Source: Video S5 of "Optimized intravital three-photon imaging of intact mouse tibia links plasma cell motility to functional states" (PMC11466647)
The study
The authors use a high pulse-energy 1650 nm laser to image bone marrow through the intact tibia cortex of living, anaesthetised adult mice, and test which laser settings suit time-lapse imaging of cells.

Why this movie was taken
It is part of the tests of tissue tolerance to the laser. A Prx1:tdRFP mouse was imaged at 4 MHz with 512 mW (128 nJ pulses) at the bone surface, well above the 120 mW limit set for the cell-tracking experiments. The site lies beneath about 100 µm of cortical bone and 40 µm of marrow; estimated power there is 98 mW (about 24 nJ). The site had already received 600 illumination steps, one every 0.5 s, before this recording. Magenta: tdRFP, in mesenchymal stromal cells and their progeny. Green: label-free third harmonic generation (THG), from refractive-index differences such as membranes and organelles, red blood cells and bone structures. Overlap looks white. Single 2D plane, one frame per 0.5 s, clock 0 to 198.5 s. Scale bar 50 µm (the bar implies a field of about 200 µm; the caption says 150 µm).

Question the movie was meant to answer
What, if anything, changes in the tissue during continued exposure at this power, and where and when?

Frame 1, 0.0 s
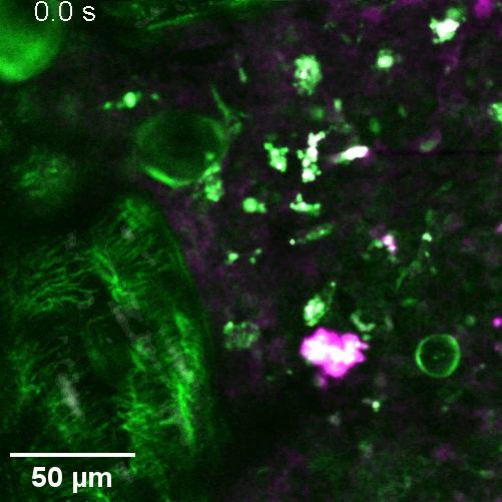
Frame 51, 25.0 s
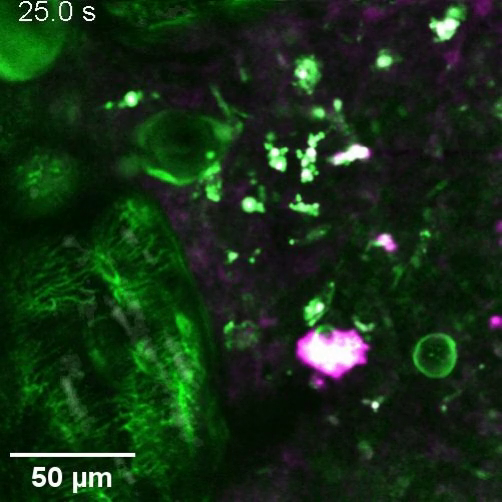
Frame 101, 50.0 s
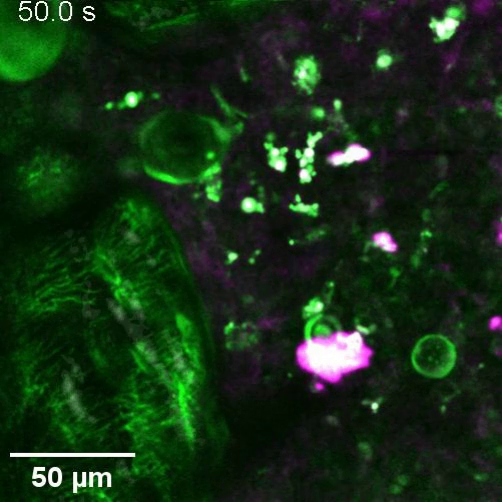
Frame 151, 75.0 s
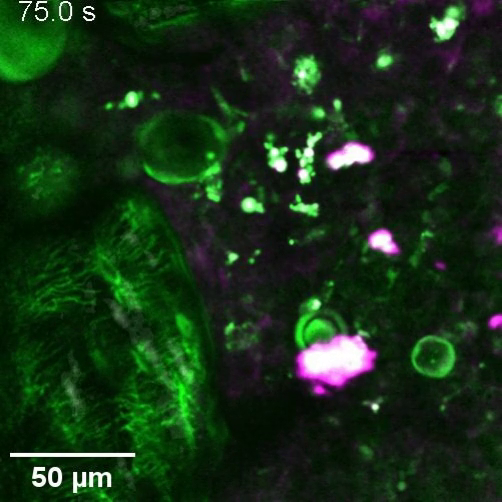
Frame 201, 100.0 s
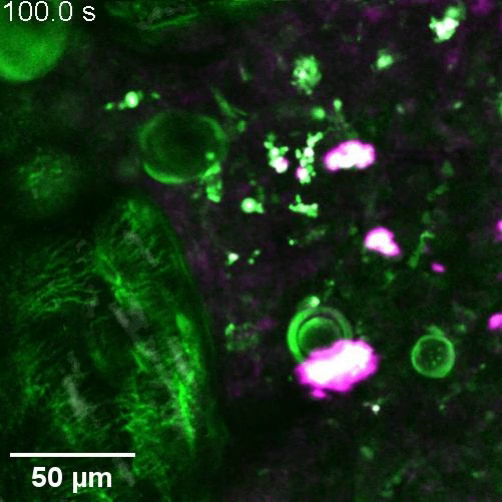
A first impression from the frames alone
Brightening and spreading in the tdRFP channel precedes every compartment whose origin is in view. Seen: each body gains signal and area for tens of seconds before a THG-rimmed compartment appears (about 21-25 s, 110-112 s and by 157 s), while the diffuse tdRFP haze dims. Onset order follows initial size, largest first. Established: bleaching alone would dim tdRFP. Inference: a self-reinforcing change, such as fluorescent and absorbing photoproducts forming in already absorbing material, may run away to local injury. If so, rising signal at a bright body would be an early warning, visible about 20 s to over 100 s ahead. Display saturation could exaggerate the spread.

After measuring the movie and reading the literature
Glowing spots grow before laser bubbles form
In one over-exposed site of mouse bone marrow, all four bright red spots that gave rise to bubbles were brightening or growing beforehand, a laser-damage sequence already described in other tissue.

What cannot be tested comes first. These files hold one high-power site in one mouse, with clipped display values and no spectra or unlabelled control. Sequence can be judged; cause cannot.

Bubbles arose at four bodies in view, and all four brightened or grew first. The upper body grew about fourfold before its bubble at 106-111 s, and the lower about sevenfold before 155 s. The largest gained only 8% before a dark notch and rim appeared at 20-25 s. A body cut by the right edge rose erratically before a very large bubble at about 103 s. A later bubble at 144 s emerged from the flank of the already spreading upper body.

For the two small bodies expansion is real: radius nearly doubles while edges sharpen, and red rises more than THG. For the largest, edges did not sharpen, so saturation remains possible. Meanwhile the haze dims and 18 of 31 bright spots fell below 0.9x by 100 s. A slight focal shift cannot be excluded.

Several measurements cut against the wider claim. Of five spots that rose more than 1.2x by 100 s, three bubbled and two did not in view, although one of these lies at the frame edge; the count depends on the baseline, being three of nine with an unsteady one. No remaining non-riser bubbled, but this comparison was made after the fact. Order by size fails if the cut edge body is counted. Growth accelerates in one body, levels in another and slows in the largest, so a general runaway is unsupported. Since 300 s of exposure preceded the recording, true lead times are unknown.

Other movies do not show the full sequence (0 of 3). In a low-power run 0 of 70 bright spots ended above 1.2x. Three new spots beside vessels in two short clips may be early lesions or stuck cells.

The best inference is cumulative photodamage: fluorescent photoproducts or microplasma glow spread, then overheating makes a bubble. The source caption already says that damaged areas bright in both channels result in air bubbles; Figures 4 and 5 and Supplemental Figure 7 do not plot it. The nearest paper, PMC10939229, reports new three-photon fluorescence first, increasing until bubbles form, as a damage monitor; PMC4208781 reports growing damage fluorescence in living brain. What is left as new is a marrow example with rough timings from four bodies.

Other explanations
1. Display saturation or blooming: about 10% as main cause for the small bodies taken together, perhaps 30% for the largest body's 8%. Against: sharper edges with growth in the small bodies; other bright spots fade. For: cores clipped throughout; largest body's edge did not sharpen.

2. Focal shift, or tissue pushed by bubbles: about 10% as main cause, likely a minor contributor. For: correlation falls to 0.94, and some structures leave the plane. Against: rise precedes bubbles and is confined to few spots.

3. Microplasma light, the authors' suggestion, instead of stable fluorescent photoproducts: inside the damage explanation and not separable here; roughly 25% as the main light source.

4. THG leaking into red: under 5% for the bodies before bubbling; plausible for faint red bubble rims.

5. A biological rise in tdRFP: under 2%; it is not an indicator and most red signal fades.

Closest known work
Nearest: PMC10939229 (opened). Chicken breast, SLAM microscopy: new three-photon autofluorescence appears first, increases until bubbles are generated, then spreads centre to edge; used for inline photodamage monitoring. Same: order, growth, warning use. Differs: ex vivo unlabelled muscle, another laser. Left as new: only the tissue (living marrow, 1650 nm, red reporter) and rough timings for 4 bodies.

PMC4208781 (opened). Rising endogenous fluorescence marks cumulative photodamage in mouse brain in vivo and ex vivo; spots grow in number and size; late bubbles attributed to overheating on carbon. Differs: picosecond excitation, unlabelled brain.

PMC12407279 (opened). 'Hyper-fluorescence' growth as a phototoxicity assay, attributed to linear absorption and triplet build-up. Differs: tissue and wavelength.

PMC8849342 (opened). 1650 nm tumour and bone imaging, calcium rise and 'burning marks' above a toxicity threshold; no fluorescence-then-bubble sequence in the passages read.

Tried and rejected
Misplaced boxes for the upper and lower bodies, redone. 1-s baseline rejected because global red fluctuates in the first 4 s; replaced by 7-11 s, which shrank the largest body's rise from 13% to 8% and the risers from 9 of 30 to 5 of 31. Second upper bubble as a counterexample withdrawn. Fixed ROI for the largest notch failed. mmc6 3-min end ratios rejected (fade-out). Right-hand drift estimates after 140 s spoilt by the giant bubble. Searches 25, 26, 32, 33 gave no closer precedent.

